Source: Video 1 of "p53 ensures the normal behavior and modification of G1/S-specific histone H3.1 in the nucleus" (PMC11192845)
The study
The authors use human cancer cell lines, normal human mammary epithelial cells and mouse fibroblasts, with or without p53, to ask whether p53 influences where histone H3.1 is found in the nucleus, and how it is modified, during the G1/S phase. H3.1 is made mainly in G1/S and imported from the cytosol.

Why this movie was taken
It is a FRAP (bleach and watch) experiment on one nucleus, called nucleus #1. The cells are living H1299 cells, which lack p53, held at G1/S with a thymidine block. Dronpa, a fluorescent protein with reversible photobleaching, was knocked in at the end of the HIST1H3A gene, so green shows H3.1-Dronpa. Nuclear fluorescence was bleached with a 488-nm laser at full power for 0.5 s; the caption assigns the photobleaching to frames 1, 2 and 3. Images were then taken every 5 min for 2–3 h at low laser power. Single panel, confocal; no clock or scale bar is visible in the two frames checked.

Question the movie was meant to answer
After bleaching, does H3.1-Dronpa signal change in the nucleus, and if so when and where?

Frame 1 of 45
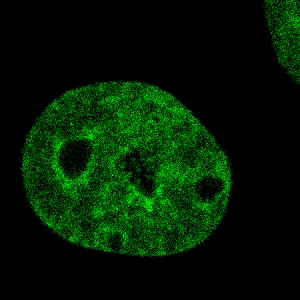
This H1299 nucleus has built H3.1-Dronpa into its chromatin throughout, so the signal maps where tagged H3.1 sits. It is strongest in patches around the nucleoli, with a weaker, uneven rim at the nuclear edge, and this fits the denser heterochromatin known to gather at both places. The nucleoli, where ribosomal RNA is made and DNA is sparse, stand out as three large voids, the central one irregular; a smaller gap near the lower edge may be another.

In other work, newly made H3.1 pairs with H4 in the cytosol, is carried in by chaperones and importins, and is deposited behind replication forks by CAF-1. Thymidine starves the forks of dCTP, holding these p53-null cells at G1/S, when H3.1 supply rises but DNA synthesis is limited. The cytoplasm is dark, so any soluble pool there is below detection.

Bleaching the nuclear Dronpa should make later arrivals visible: nucleosomal H3.1 exchanges slowly, so returning signal could report import and its first destinations. Dronpa can also switch back on, which would instead restore the old pattern in place.

The caption counts this frame within the bleaching series, but the nucleus still fluoresces, as does its neighbour, so bleaching is not yet evident and this pattern serves as the provisional starting map.

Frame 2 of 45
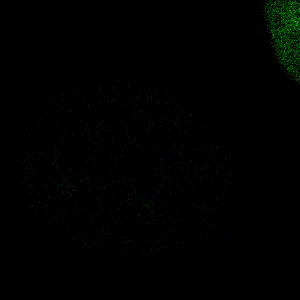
The laser has silenced nearly all the Dronpa in this nucleus, while the H3.1 carrying it has probably stayed in its nucleosomes. Chromatin cannot shed its H3.1 this fast and completely, and the neighbouring nucleus still fluoresces, so the loss reflects local light exposure rather than general dimming. In other work, strong 488-nm light flips Dronpa's chromophore to a protonated, non-fluorescent trans form; full power may also destroy some molecules for good.

The few remaining specks are slightly denser beside the left nucleolus and below the central one, where H3.1-Dronpa was richest, so they are probably residual unswitched molecules, not new arrivals. They set the floor that any recovery must exceed.

Dark Dronpa reverts spontaneously only over many hours, so it should add a small, slow return in the old pattern. H3.1 made or imported later could arrive fluorescent. Frame 1 now stands as the pre-bleach map.

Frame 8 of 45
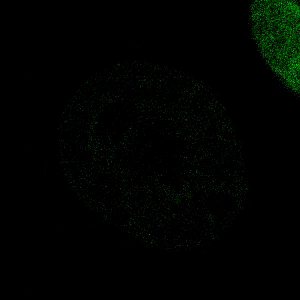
H3.1-Dronpa fluorescence is beginning to return, but only slightly. After staying at about 1% of its starting level through frame 3, it creeps up to a faint, nucleus-wide haze of about 4% by frame 8, about 25 min later on the stated schedule. The nucleoli stay dark, and the signal is a little denser beside the left nucleolus, below the central one and along the side facing the neighbour. The first two sites were rich before bleaching, so the old chromatin map is re-emerging, with no sign of filling from the nuclear edge inward.

That favours dark Dronpa switching back in place, which in other work (half-life of many hours) would restore a few percent by now. Imported H3.1 joining the same chromatin could look alike. The neighbour, which lost about a fifth of its signal when its partner was bleached, also brightens, as partial Dronpa reactivation or a focus change would produce.

The nucleus has shifted and turned clockwise by roughly a quarter of a right angle, with its nucleoli moving together. Cytoskeletal motors probably drive this, and such movement suggests the cell survived the bleach.

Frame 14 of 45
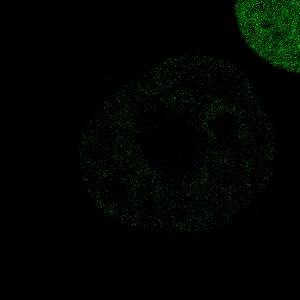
H3.1-Dronpa keeps regaining fluorescence slowly but steadily. Between frames 8 and 14 the nucleoplasmic signal roughly doubles, to about 8% of its starting level. It now outlines the smaller nucleolus, whose interior stays dark, and the nuclear edge shows no front moving inward. This strengthens the reading that fluorescence is returning to chromatin, including perinucleolar sites that were rich before bleaching. Dark Dronpa switching back in place fits. Slow incorporation of imported H3.1 would fit too.

A round dark zone also opens in the middle of the nucleus and is clearly broader than the irregular central nucleolus seen before bleaching. It probably includes that nucleolus, but something more must exclude chromatin there, such as a dent in the nucleus or a different focal section.

The nucleus also turns clockwise by slightly more than a right angle in about 30 min on the stated schedule. Its nucleoli and flattened flank turn together, so the whole nucleus rotates rather than the nucleoli travelling through chromatin. In other cells, dynein on microtubules and actin linked to the envelope drive such turning. The side facing the neighbour is no longer notably denser, so its earlier enrichment probably belonged to chromatin that has since rotated away.

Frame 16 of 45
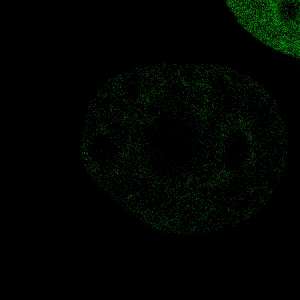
Chromatin turns as one body and carries its returning H3.1-Dronpa with it. The nucleus rotates clockwise by another 25–30° in about 10 min on the stated schedule, a little slower than its earlier rate of nearly 4° per minute. Such sustained turning suggests lasting force on the envelope, probably from motors, and continued cell activity rather than a brief jolt from the bleach.

The denser rim stays with the right-hand nucleolus as it moves, and a fainter one now borders the left nucleolus, near the nuclear edge. Because these enrichments travel with their nucleoli, most of the visible H3.1 is probably held in chromatin rather than diffusing freely. That does not separate dark Dronpa switching back in place from new H3.1 deposited there.

Recovery continues, with nucleoplasmic H3.1-Dronpa gaining about a quarter since frame 14 to reach roughly 10% of its starting level. The central dark zone narrows a little and small gaps appear near the upper edge, but a tilt or focus change could expose different chromatin, so I would not read this as H3.1 entering a nucleolus.

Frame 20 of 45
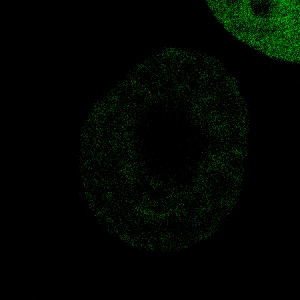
The nucleus spins faster while H3.1-Dronpa recovery carries on. The line joining the two smaller nucleoli turns clockwise by only 10–15° at first, then about 30° per frame, roughly 100° in 20 min on the stated schedule. The envelope's flattened flank travels with them, so the envelope and chromatin still turn as one. Motor force on the envelope has probably increased, or resistance from its cytoskeletal anchors has fallen. The neighbouring nucleus also edges closer, while the shallowly concave flank lies on the side away from it, so contact pressure is not needed to explain that shape.

Nucleoplasmic H3.1 signal gains nearly another third and reaches about 13% of its starting level, with no front at the rim or inside the nucleoli. The arc beside the former right-hand nucleolus rotates with it to the lower side. This suits slow Dronpa reversion in place or steady deposition onto the same chromatin; thymidine should limit the second.

The central dark zone is broad again, now about a third of the nuclear length, so it is much more than the pre-bleach central nucleolus. The other small nucleolus becomes indistinct, probably through tilt or focus.

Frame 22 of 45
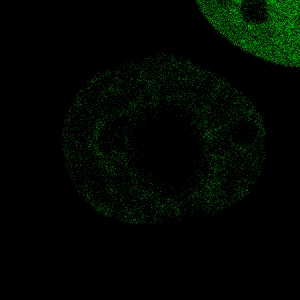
The nucleus is turning at its fastest pace so far, about 70–75° clockwise in 10 min on the stated schedule, and its long axis swings round with the nucleoli. A flattened flank now faces the neighbour. Sustained motor pulling on the envelope remains the likely cause, though its source is not visible.

H3.1-Dronpa keeps recovering, to about 15% of its starting level. The dense arc stays on the outer side of its small nucleolus as that travels from below the central dark zone to its left. Adding the earlier turns, chromatin has nearly completed a full revolution, so this is probably the same left nucleolus that was rich before bleaching. The returning pattern therefore fits the old chromatin map, favouring Dronpa reactivation in place, although new H3.1 added to the same chromatin would look similar.

The other small nucleolus is distinct again, supporting tilt or focus as the reason it had faded. Nucleolar interiors remain dark, with no advancing front from the nuclear edge. The dark zone sits between the two small nucleoli, roughly where the central nucleolus was, but far exceeds it in size.

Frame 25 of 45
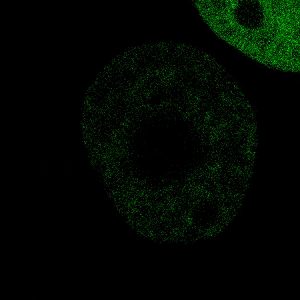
The nucleus keeps rotating clockwise but more slowly, about 70–75° in 15 min on the stated schedule, or roughly two-thirds of the previous rate. It has now passed a full revolution since bleaching, so the driving force is probably persistent but fluctuating.

A dent in the envelope turns with it, from the lower edge toward the lower left. It deepens by frame 24, when the central dark zone reaches toward it, then relaxes into a nearly straight flank by frame 25. This could be a transient cytoskeletal indentation, or a fold passing through focus, so I would not call it damage.

H3.1-Dronpa gains about another sixth, to nearly a fifth of its starting level, so recovery has not levelled off. Its dense arc stays on the outer side of the same small nucleolus and is now a looser patch above it; that nucleolus has shrunk to a small gap, probably from tilt or focus. Signal staying with turning chromatin supports bound H3.1, but a steady rise leaves its source unresolved: slow Dronpa reactivation or deposition of new H3.1.

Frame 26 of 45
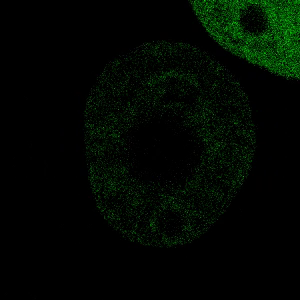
The nucleus keeps turning clockwise as one body: the line joining its two small nucleoli swings about 20–25° in 5 min on the stated schedule, close to the average of the last interval and below the earlier peak. The straight flank moves from the lower left to the left with them, so force on the envelope, probably from cytoskeletal motors, is still being passed to the chromatin.

The small nucleolus that had shrunk to a gap is wide again as it passes above the central dark zone, and the loose patch is once more a distinct H3.1-Dronpa arc on its outer side. Such quick reappearance supports tilt or focus as the cause of the shrinkage, and suggests that H3.1 enrichment is stably bound to chromatin there rather than newly placed.

Total H3.1-Dronpa signal dips by about 5% in this single step, and the neighbour dips by a similar fraction, so focus is the likelier cause than loss of H3.1. It does not mark an end to the recovery. Nucleolar interiors stay dark and the rim shows no front. The neighbour nucleus shifts slightly closer.

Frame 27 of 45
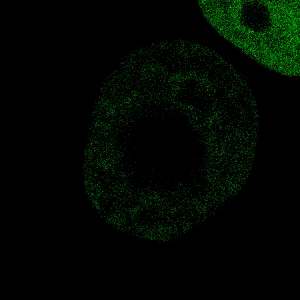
The nucleus is still turning clockwise as one body, perhaps a little more slowly: it swings about 15–20° in 5 min on the stated schedule, slightly less than in the previous step. The straight flank moves with its nucleoli, from the left toward the upper left. Force on the envelope therefore probably keeps fluctuating, with motors pulling in bursts or against changing resistance.

The two small nucleoli change in opposite ways. The upper one becomes a clearer void, bordered by H3.1-Dronpa on its outer side and by a chromatin strip separating it from the central dark zone, while the lower one turns faint. A slight tilt of the nucleus, bringing one into the focal plane as the other leaves, explains this better than H3.1 moving between them. The dark zone also widens a little.

Overall H3.1-Dronpa regains most of its small dip, with dark nucleoli and no front at the rim, so its source stays unresolved. The neighbour moves slightly away again, so its earlier approach was probably just small back-and-forth motion.

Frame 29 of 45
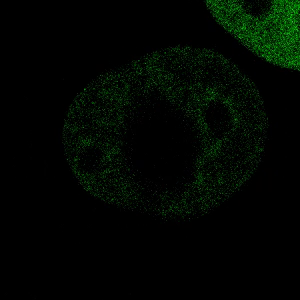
The nucleus keeps turning at a good pace: the line joining its two small nucleoli turns clockwise by about 25° in each step, roughly 50° in 10 min on the stated schedule. Its long axis swings round with them, as expected if fluctuating cytoskeletal force is turning envelope and chromatin together.

Both small nucleoli are now distinct voids edged by H3.1-Dronpa, most clearly the right-hand one, whose rim is nearly complete. The left one's return supports tilt or focus as the cause of its fading, and the sharper rims probably reflect focus as well as growing signal.

The straight flank turns to the upper left and becomes shallowly concave, with the central dark zone extending toward it, much as in frame 24. Recurrence at what is probably the same envelope site suggests a persistent groove or a softer region that yields repeatedly, rather than a random dent.

H3.1-Dronpa outside the dark zone rises by about 7%, to nearly a fifth of its starting level. Nucleolar interiors stay dark, and the source of recovery remains unresolved.

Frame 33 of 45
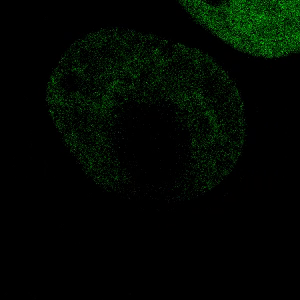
The nucleus almost stops turning, and slides past a dark zone that does not move with it. The line joining its small nucleoli swings clockwise by about 25° in the first step, then only about 10–15° over the next 15 min on the stated schedule, so motor pull has probably weakened or become balanced by resistance. The nucleus meanwhile shifts toward the upper left by more than a tenth of its length. The neighbour moves broadly the same way, so shared cell movement or stage drift may contribute.

The dark zone stays almost where it was. It therefore ends up off-centre, away from the midpoint between the two small nucleoli where the central nucleolus sat before bleaching, and it opens toward the lower edge, where chromatin fades. Chromatin it covered earlier shows H3.1-Dronpa again once outside it. The zone is thus unlikely to be a nucleolus; a structure outside the nucleus that indents it from above or below is my best guess.

The shallow envelope dent travels from the upper left to the top. The right small nucleolus loses its clear void while its H3.1-Dronpa arc persists on the outer side, probably through tilt or focus. Overall H3.1-Dronpa rises by about a fifth, to over 20% of its starting level, so recovery continues.

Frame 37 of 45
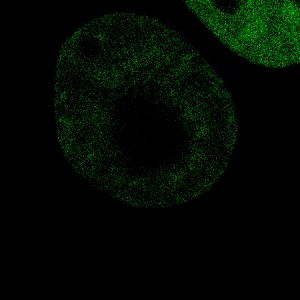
The nucleus keeps turning clockwise, slowly and unevenly, by about 25° in 20 min on the stated schedule, with a pause between frames 35 and 36. Motor pull is therefore probably weak or nearly balanced, rather than gone. The groove-bearing flank comes round to face the neighbour and is almost straight by frame 37.

A small chromatin-poor gap opens on that flank by frame 34. It lies as far from the left small nucleolus as the small gap near the lower edge did before bleaching, so it is probably that fourth, smaller nucleolus coming back into the focal plane.

The broad dark zone stays nearly in place. Chromatin returns between it and the lower edge around frame 36, closing a ring. This comes too quickly for newly imported H3.1, so the nucleus has probably tilted or shifted relative to whatever makes the zone. The right small nucleolus and its distinct arc disappear from frame 34 onward, when rotation carries them to the margin of the zone.

H3.1-Dronpa gains about another seventh and reaches roughly a quarter of its starting level nearly 3 h after bleaching. Such a steady rise fits dark-state reversion, new deposition despite thymidine, or both.

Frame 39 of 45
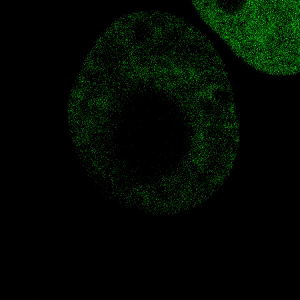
The nucleus picks up speed again, so the slow spell since frame 29 was another swing in force rather than a final stop. Its small nucleolus, now nearly at the top, turns clockwise about 10° in the first step and 20–25° in the second. The flank facing the neighbour steepens with it, so motors probably still turn envelope and chromatin together. The gap to the neighbour narrows through this turn and shape change, with no sign of contact.

The small chromatin-poor gap on that flank becomes clearer and keeps its distance from the small nucleolus as both turn, edged on its inner side by H3.1-Dronpa in frame 39. That fits a small nucleolus fixed in the chromatin, although the envelope groove cut in section would look similar.

Chromatin on the lower left thins again beside the broad dark zone, which stays nearly still as the nucleus turns around it. H3.1-Dronpa outside that zone still rises, by about 5%, to roughly 27% of its starting level. The nucleoli stay dark and no rim front forms, so the source of recovery is still unresolved.

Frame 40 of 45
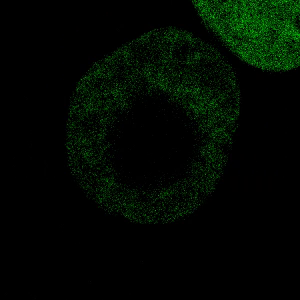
The nucleus is still turning clockwise as one body, slightly faster than in frame 39, so this is a sustained upswing in force, probably from cytoskeletal motors. Its small nucleolus, the chromatin band above the dark zone and a flattened flank, now at the upper left, all swing about 25–30° in 5 min on the stated schedule. The nuclear centre also shifts slightly down while the neighbour's lower edge edges up, so stage drift alone does not explain this.

The dark zone does not turn with them. As the nucleus shifts down, the zone comes to lie nearer its middle, with H3.1-Dronpa chromatin all the way round it, including the lower left that had thinned. This is what a stationary object indenting the nucleus, or a tilt, would do. The small gap on the flank facing the neighbour shrinks to at most a faint thinning at the rim, so it has probably left the focal plane.

H3.1-Dronpa changes little in this single step, stays out of the nucleoli and forms no rim front. The enriched band moves with the chromatin, supporting bound H3.1 but not identifying the source of the recovery.

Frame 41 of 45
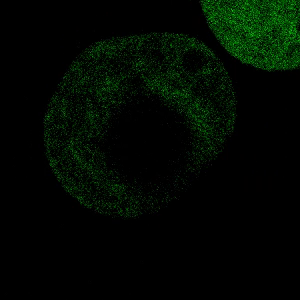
The nucleus keeps its regained pace, so cytoskeletal motors are probably still driving the envelope and chromatin round together. Its small nucleolus and the flattened flank, now along the top, turn clockwise by about 20–30° in 5 min on the stated schedule. The nucleus also broadens away from the neighbour, partly because its long axis swings round.

The dark zone again barely moves while chromatin turns around it, widening on its left and thinning on its lower right as the nucleus shifts. That is hard to explain if the zone were a nucleolus carried by the chromatin, and easier if something outside the nucleus presses into it or lifts that part out of the focal plane. A short dark point now projects from the zone's upper side, between the chromatin bands, and may be a true nucleolus beginning to emerge. The small nucleolus becoming a clearer void fits a focus change better than H3.1 leaving it.

H3.1-Dronpa shows no gain in this step. Its dense band persists between the small nucleolus and the dark zone, with dark interiors and no rim front, which again suggests bound H3.1 and leaves reactivation versus deposition undecided.

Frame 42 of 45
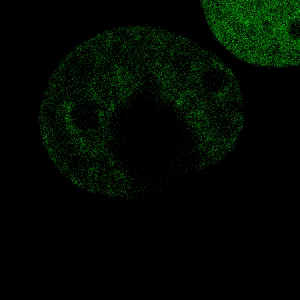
The nucleus keeps turning clockwise at about 20–25° in 5 min on the stated schedule, so the motor force on its envelope is probably holding. The small nucleolus near the neighbour swings round with it.

A second small nucleolus reappears as a clear void on the left, with its H3.1-Dronpa arc again on the outer side. Its distance from the first matches the pre-bleach pair, so it is almost certainly the arc-bearing nucleolus lost from the right side at frame 34. Rotation has since carried it behind the stationary dark zone and out again. Its enrichment has survived roughly two turns since bleaching, which supports H3.1 held stably in perinucleolar chromatin. It also shows that chromatin hidden by the zone keeps its signal, so the zone is not simply a place where light has switched Dronpa off.

The nucleus also becomes wider and shorter, and the dark zone now reaches a shallowly indented lower-right flank. The point on the zone's upper side lies roughly midway between the two small nucleoli, where the original central nucleolus should be.

H3.1-Dronpa shows no clear gain in this step and no rim front. A restored old map still fits Dronpa reactivation, but does not exclude deposition.

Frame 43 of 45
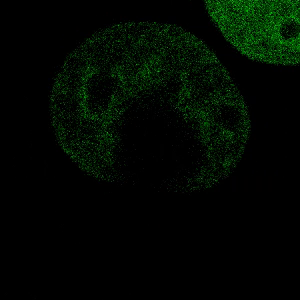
The nucleus keeps turning clockwise as one body, probably still driven by cytoskeletal motors. The line joining its two small nucleoli swings about 25–30° in 5 min on the stated schedule, while their separation barely changes, so the chromatin between them is not being stretched or sheared. The nucleus also shifts slightly to the right.

The opening between the dark zone and the nuclear edge moves from the lower-right flank to the bottom. The zone itself has hardly moved, and around frames 31–35 it opened through the opposite side of the nucleus. The opening is therefore probably wherever the nuclear edge happens to cross a stationary indentation, rather than a fixed nuclear feature. Chromatin now visible at the lower right has probably been carried there, not newly filled with H3.1.

The left nucleolus keeps its H3.1-Dronpa arc on the outer side. Signal outside the zone is about 28% of its starting level, with no clear gain in this step and still no front at the rim. H3.1 appears chromatin-bound, leaving reactivation versus deposition unresolved.

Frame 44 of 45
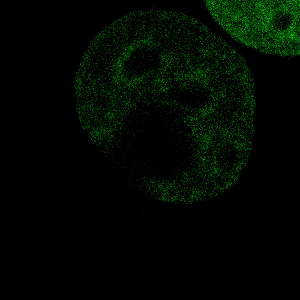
The nucleus turns clockwise a little faster, so motor force on its envelope has probably risen again. The line joining its two small nucleoli swings about 35–40° in 5 min on the stated schedule, with little change in their separation, so the chromatin between them still moves as one body. The long axis swings toward upright and the nuclear centre shifts right, narrowing the gap to the neighbour without visible contact.

The original central nucleolus probably comes clear of the dark zone. A separate void, rimmed by chromatin, now lies between the two small nucleoli, about midway along their line as the central one did before bleaching. The three voids together repeat the pre-bleach row after about two turns. The broad dark zone beside them must then be something else, which fits an indentation that stays put as the nucleus moves past. As the nucleus shifts right, the zone's opening comes to lie at the lower left.

The H3.1-Dronpa arc stays on the outer side of its nucleolus. Signal outside the zone edges up by about 4% with no rim front. Bound H3.1 still fits, but the source of recovery remains unresolved.

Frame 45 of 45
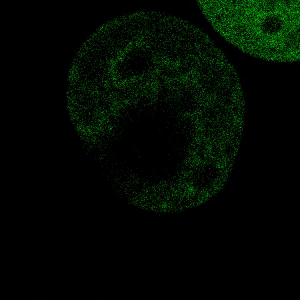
The nucleus slows sharply, so the last burst of motor force on its envelope has probably eased. The line joining its two small nucleoli turns clockwise by only about 10°, with little change in their separation. Nucleus and neighbour shift together to the left and slightly downward, so drift or shared movement explains that displacement.

The void identified as the original central nucleolus blurs into the dark zone again as the dividing chromatin strip fades, probably through a small tilt. The zone's opening toward the lower-left edge persists but is partly veiled by faint chromatin, as the same tilt would produce.

H3.1-Dronpa outside the dark zone ends at somewhat under a third of its pre-bleach level, with its perinucleolar arc intact, dark nucleoli and no rim front. The return has been gradual through most of the movie, slowing only over the last few frames, so fluorescent H3.1 keeps reappearing in this p53-null nucleus. Slow Dronpa reactivation, deposition of new H3.1, or both would fit. Forty-two 5-min steps exceed the stated 2–3 h, so my rotation rates are approximate.

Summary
Chromatin holds H3.1-Dronpa throughout this p53-null nucleus. In other work, new H3.1 is imported with H4 and deposited at replication forks, which thymidine restrains. Before bleaching (frame 1), H3.1 is enriched around nucleoli and weakly at the rim. The laser silences about 99% of the signal by frame 2, probably leaving the histone in place. Fluorescence then returns gradually: about 4% of the starting level by frame 8 (nominally 25 min after frame 3), 8% by frame 14, 13% by frame 20, 19% by frame 29, 26% by frame 37 and 29% by frame 45 (nominally 210 min, although the caption says 2–3 h). It slows only over the last few frames. These values are displayed brightness outside a central dark zone. Returning signal follows chromatin, including a perinucleolar arc. Meanwhile the nucleus turns clockwise about twice, fastest around frames 20–22 and almost stalling around frames 30–37. Envelope and chromatin turn together, probably driven by cytoskeletal force, around a dark zone that stays nearly still.

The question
Yes: H3.1-Dronpa signal returns slowly and steadily to between a quarter and a third of its starting level, with no early plateau. It returns throughout the chromatin in its old pattern, while nucleoli and the dark zone stay empty. The rim is somewhat stronger relative to the interior than before bleaching in most frames from 5 onward, but no front moves inward, and focus could contribute. The movie cannot tell imported H3.1 from Dronpa switching back on. A related protein's dark state lasts about 4 h (PMC5618567), so reversion matters on this timescale. The neighbour lost about a fifth of its signal at the bleach and regained most of it by frame 8, which hints at the same effect. In the companion movies, nuclei expressing p53 QM also regain about a quarter to a third by frame 31, so the amount of return alone does not show a p53 effect.

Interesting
1. The nucleus rotates persistently but unevenly, roughly 200° per hour. In Caco-2 cells, concentric actomyosin turns the nucleus clockwise at about 50° per hour (PMC12387757). The rotation is clear; its cause here is a guess. Test unbleached cells, dynein or actin inhibitors, and LINC-complex disruption.

2. The central dark zone is not the central nucleolus. It grows from about a quarter to nearly half the nuclear length and stays almost still while the nucleus turns and shifts. The original central nucleolus probably reappears beside it in frame 44. Chromatin inside the zone in frame 31 is bright again by frames 42–44, much faster than the bleached signal recovered, which argues against local switching-off of Dronpa. A structure pressing into the nucleus from above or below, such as Golgi or a vacuole, is likelier but unproven; a second p53-null nucleus (Video 2) develops a smaller dark patch at its edge. Test with z-stacks, an envelope marker, a DNA dye and Golgi or centrosome labels.

3. An H3.1 arc returns beside the same small nucleolus and persists through two turns, matching the pre-bleach rim there. It could mean stable heterochromatic H3.1 whose Dronpa switches back on, or repeated local deposition. Test in fixed cells or with cycloheximide, or use SNAP pulse-labelling to separate old from new H3.1.

